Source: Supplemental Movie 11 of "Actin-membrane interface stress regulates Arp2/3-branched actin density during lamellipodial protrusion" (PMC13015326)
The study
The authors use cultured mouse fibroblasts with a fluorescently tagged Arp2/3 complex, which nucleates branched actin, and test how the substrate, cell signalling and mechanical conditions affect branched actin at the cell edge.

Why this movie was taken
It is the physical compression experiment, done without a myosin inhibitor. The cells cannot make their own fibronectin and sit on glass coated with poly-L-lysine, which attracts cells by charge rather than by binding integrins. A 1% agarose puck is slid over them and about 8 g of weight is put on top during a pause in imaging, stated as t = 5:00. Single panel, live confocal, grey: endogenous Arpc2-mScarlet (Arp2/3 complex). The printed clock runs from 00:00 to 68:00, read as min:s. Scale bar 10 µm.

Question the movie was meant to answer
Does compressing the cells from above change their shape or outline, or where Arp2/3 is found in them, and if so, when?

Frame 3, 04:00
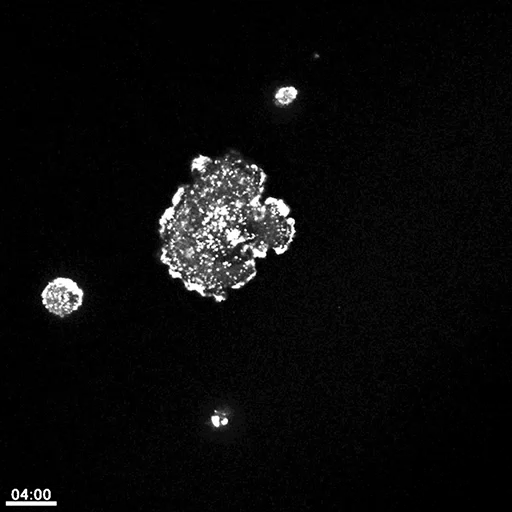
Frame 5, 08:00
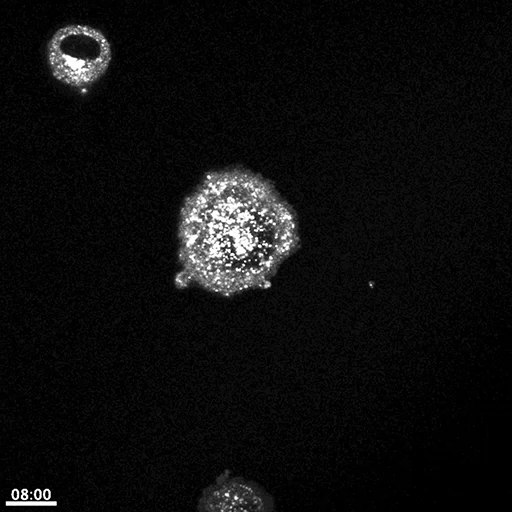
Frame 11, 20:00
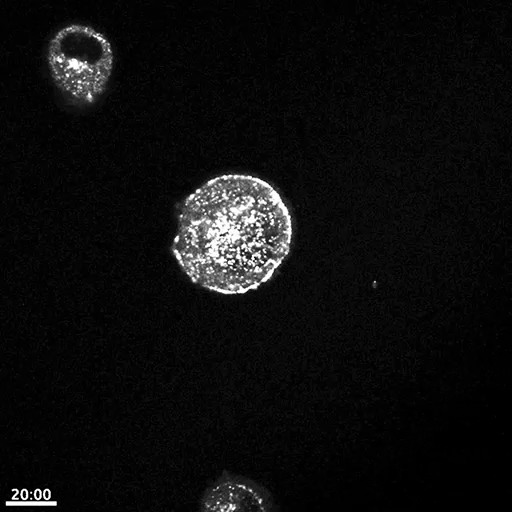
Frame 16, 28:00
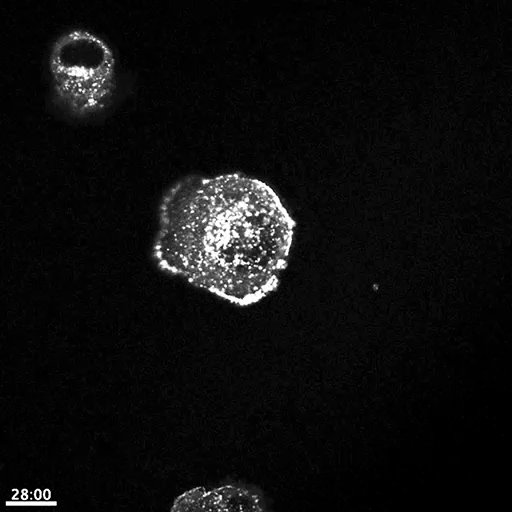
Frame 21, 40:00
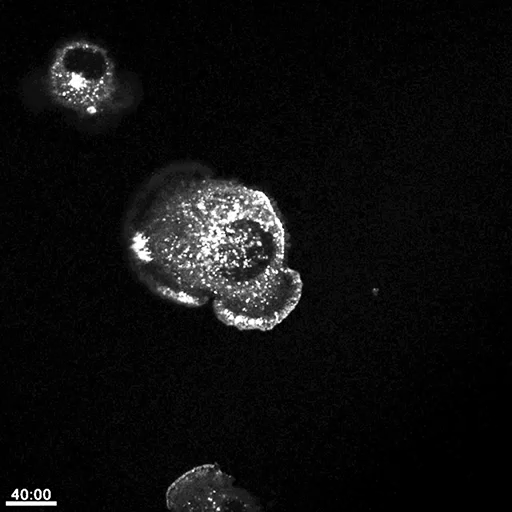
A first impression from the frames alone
Separated cells begin to extend nearly together, about 20 minutes after loading. Frames: the central cell stays almost circular to 20:00. By 24:00–28:00 it pushes out lobes, the upper neighbour gains a very dim skirt and the lower neighbour gains an Arpc2-edged lobe. The cells do not touch. Inference: if each cell broke symmetry on its own clock, onsets should scatter, so near-synchrony hints at a shared trigger. That could be slow drainage or creep of the gel, the load reaching the cells late, or recovery from a shared disturbance. Loaded hydrogels are known to relax slowly as water leaves. Three cells and 4-min sampling make chance agreement quite possible.

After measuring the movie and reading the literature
Loaded cells extend late, timing possibly chance
After a weighted gel was laid on them, three separate cells in one field pushed outwards most clearly from about 20 to 28 minutes on the clock, but one of them had been growing slowly since the first loaded image, and three cells are too few to tell a common trigger from chance.

What could not be tested comes first. The claim of a shared trigger needs onset times from many loaded and unloaded cells, gel height, and a puck-only control. None exists in these files, and this is the only compression movie.

What is seen: 3 of 3 cells extend. The central cell shrinks after loading to a minimum at 16:00, then pushes out lobes on the left at 20-24 min and at the lower right at 28-32 min. The visible part of the lower cell stays flat until a new Arpc2-edged lobe appears at 28:00. The upper cell is different: its area rises in every interval from 08:00 to 28:00, although its gain steps up at 20:00, and dim skirts follow.

Whether this is near-synchrony depends on the criterion. By clear edge advance the cells start at 20, 20 and 24-28 min, which favours the first reader. By any area growth the upper cell starts at 8-12 min, which does not. The lower cell is cut by the image border, so its start may be earlier than seen. Three cells would fall within 8 min by chance in 8-24% of draws and within 12 min in 14-42%, depending on the window assumed. Three cells cannot decide it.

The source paper has a larger sample. Fig. 4 Supplement 1B averages 25 cells: area rises to about 1.3-fold in the first loaded frame and keeps growing, with wide error bars. The central cell, which first shrinks, is therefore not typical early on. That immediate jump speaks against a load that arrives late, and spreading over tens of minutes also follows blebbistatin or methylcellulose without a gel. Yet the mean curve is steepest between 16 and 32 min, which fits a weak shared second phase.

A shared disturbance is a serious rival, by inference. Cells appear and bodies vanish during the pause, the DMSO control dips after wash-in, and sorbitol-treated cells show a common delay before re-expanding.

The nearest opened papers are the source itself and PMC6310885, which describes spreading as asynchronous across a population. In amoebae, load through agarose acts within 10 s (PMC7007555). I found no report of synchronised onset under a puck; the search was limited.

Conclusion: the extensions and the central cell's delay are real in this one field. Near-synchrony is only partly confirmed, and a common cause is neither shown nor excluded. Per-cell traces from the existing 25 cells would be the quickest test.

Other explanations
1. Shared recovery from handling (about 30%, inferred). For: image contents change during the pause, when small bodies vanish and two cells appear; the central cell shrinks until 16:00; the DMSO control mean dips to about 0.8 after wash-in (Fig. 4B); the Movie 9 cell falls from about 16000 to 12100 px and partly recovers to 14200 (focus also changes). Against: the upper cell never paused; no puck-only control.

2. Gel drainage, creep or late load (about 12%, untested). For: mean growth steepest at 16-32 min. Against: mean area jumps in the first loaded frame. Spreading over tens of minutes also occurs without a gel, with blebbistatin and methylcellulose, with little lag after addition. Drift rises steadily after 20:00; gel or stage slip cannot be separated.

3. Apparent timing made by 4-min sampling, the image border or mild focus change (about 8%). For: lower cell is censored and the speck dims to 28:00. Against: lobes are large and timing holds across thresholds.

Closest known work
Nearest: PMC13015326 (source, opened): mean area of 25 cells under the same load. Left over: onset times of individual neighbouring cells, here n=3 in one field.
PMC6310885 (opened): cell spreading, fibroblasts included, is asynchronous at population level, with isotropic and anisotropic modes. Same: staggered starts, separate lobes. Differs: freshly plated, no load.
PMC7007555 (opened): load through agarose changes Dictyostelium motility within 10 s. Differs: amoebae, blebs.
PMC8907972 (opened): stacked agarose on breast cancer cells, 1-min imaging, gel drift checked; passages read give no onset after load.
PMC2581916 (opened): phases of fibroblast spreading; no load.
PMC6958526 (abstract only): poroelastic relaxation under indentation, not this geometry.

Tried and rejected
Unregistered areas were replaced because the field drifts and the lower cell is cut by the border. A second speck track locked onto a cell edge and was redone. A piecewise-linear break fit depended on threshold for the upper cell. The area measure does find spreading where it is plain: the Movie 10 cell (11436 px at frame 13 to 68483... see a check for the series, ending 68468 px) and the Movie 14 cell (about 13600 to 40454 px, after shrinking before treatment). Sorbitol (Movie 12; Fig. 4S1E) shows a population-wide delay then re-expansion without any gel; it is an osmotic response, but it shows that cells can share a delay after a common disturbance, which counts for rival 1 and against fully independent clocks.

